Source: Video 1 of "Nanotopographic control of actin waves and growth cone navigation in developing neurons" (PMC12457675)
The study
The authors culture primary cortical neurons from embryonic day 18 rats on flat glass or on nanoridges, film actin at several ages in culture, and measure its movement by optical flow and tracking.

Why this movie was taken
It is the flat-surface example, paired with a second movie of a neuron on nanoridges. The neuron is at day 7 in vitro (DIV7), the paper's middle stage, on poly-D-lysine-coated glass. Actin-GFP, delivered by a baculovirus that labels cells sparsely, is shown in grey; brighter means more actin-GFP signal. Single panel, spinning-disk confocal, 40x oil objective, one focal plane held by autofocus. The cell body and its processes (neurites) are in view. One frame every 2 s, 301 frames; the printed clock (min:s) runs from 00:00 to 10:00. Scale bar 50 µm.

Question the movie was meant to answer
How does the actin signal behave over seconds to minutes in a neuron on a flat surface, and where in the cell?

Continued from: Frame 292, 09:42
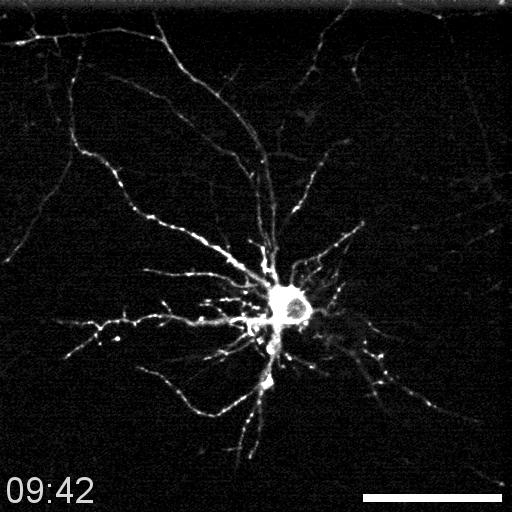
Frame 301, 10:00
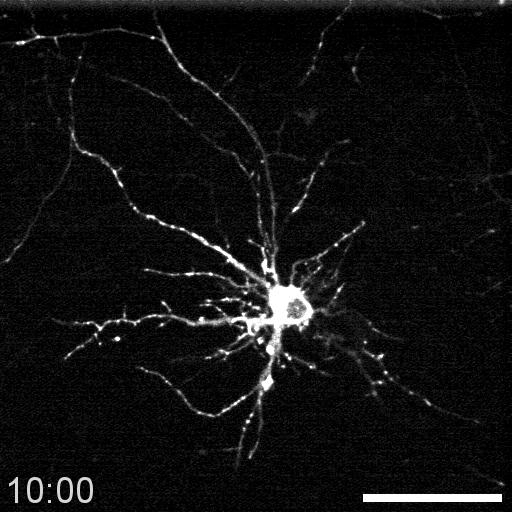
The neuron ends the ten minutes still reshaping its actin patch below the soma. The wedge becomes a four-cornered diamond about 5.4 µm long: its broad inner-distal end narrows to a corner, while the distal tip pushes out by about 0.4 µm and the soma-facing edge follows. Loss along that inner edge with assembly at the tip would explain this, as would tension between adhesions at the corners. The third spread across the shaft is thus partly trimmed, but not fully withdrawn.

The twig head near the soma persists while its stalk flickers, fading, returning and thinning again within 18 s. Its neighbour's beads become nearly equal as the outer one shrinks. On the nearer daughter branch the elongated accumulation tightens into a bead, while the second fork's bead spreads into a streak and the bead just beyond the patch stays bright.

Over the whole movie, most actin beads fluctuate over tens of seconds at nearly fixed places within a fixed arbor. Two exceptions travel: the patch itself, which doubled in area and shifted about 3 µm distally, and a few small beads on a long thin neurite, which moved toward the soma. No arbor-wide flow was visible.

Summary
At DIV7 this neuron keeps a fixed arbor, probably supported by microtubules, while actin reshapes within it over tens of seconds. Branched assembly, contraction and disassembly could drive this; actin-GFP alone cannot separate them. The most active site is a large actin patch on the neurite below the soma. It filled a spike by 01:42, merged with it into a wedge by 02:08, then shortened by 02:36. It spread across the shaft three times, by roughly 1 µm: the first two spreads reversed (by 04:04 and 05:28), while the third began by 07:12, partly withdrew at 07:50, renewed by 08:12 and was only partly trimmed at 10:00. A second point arose by 07:04, refilled the line of the old process at 07:32 and was gone by 08:00.

The patch also grew and moved. Its intense area doubled, from about 6 to 12.5 µm², and its centre shifted 3.3 µm distally against a stationary arbor. The distal edge advanced about 4 µm and the soma-facing edge about 2 µm, mostly after 06:00, so growth came before net displacement. Smaller beads brightened, merged and split independently at nearly fixed places.

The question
The movie answers it largely for where and how fast, less for how. Actin changes in the patch, in beads along the branches and in twigs near the soma, while the main arbor holds its course. Bead brightness along four neurites loses its correlation in about a minute, and typically varies by 15-20%. Over minutes, the patch drifts distally at about 0.4 µm/min until 02:45, pauses until 05:30, moves at about 0.7 µm/min until 07:20, then at about 0.4 µm/min. Directed transport is rare but present: on one long thin neurite a few small beads move toward the soma in runs of about 0.2-0.3 µm/s, one jumping 3 µm near 05:10 and another reaching a branch point and stopping there. I saw no arbor-wide flow. The movie cannot show filament direction, turnover inside saturated regions, or any effect of the flat surface without the ridge comparison.

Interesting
First, the patch's drift averages about 0.3 µm/min, against 2-3 µm/min for actin waves in younger hippocampal neurons [PMC4805541]. It could be a slow or stalled relative of those waves, or simply growth biased to the distal side. I am sure of the shift and unsure of the cause. Longer unsaturated movies with a membrane marker, photoactivated actin and Arp2/3 or myosin inhibition would test this.

Second, the beads that travel toward the soma keep their shape and move in jumps and pauses, unlike the stationary beads. Actin on endosomes or other dynein cargo is a plausible guess; Rab5 endosomes in hippocampal axons move with a bias toward the soma [PMC6385319]. It also suggests that this neurite is the axon, but without a marker that stays a guess. Endosome markers, an axon label and nocodazole would decide.

Third, a dark pocket comes and goes between patch and shaft (07:32, 09:10, 10:00). It may be an organelle, a vacuole or an opening in the mesh; my confidence is low. Membrane and organelle markers with z-stacks could help. The spot near the soma persists while its stalk flickers, and a twig on another neurite fills into a club from about 06:15 and empties by 09:42, so small protrusions hold actin for minutes. FRAP, a cytosolic fill and PSD-95 would show whether they are early spines.

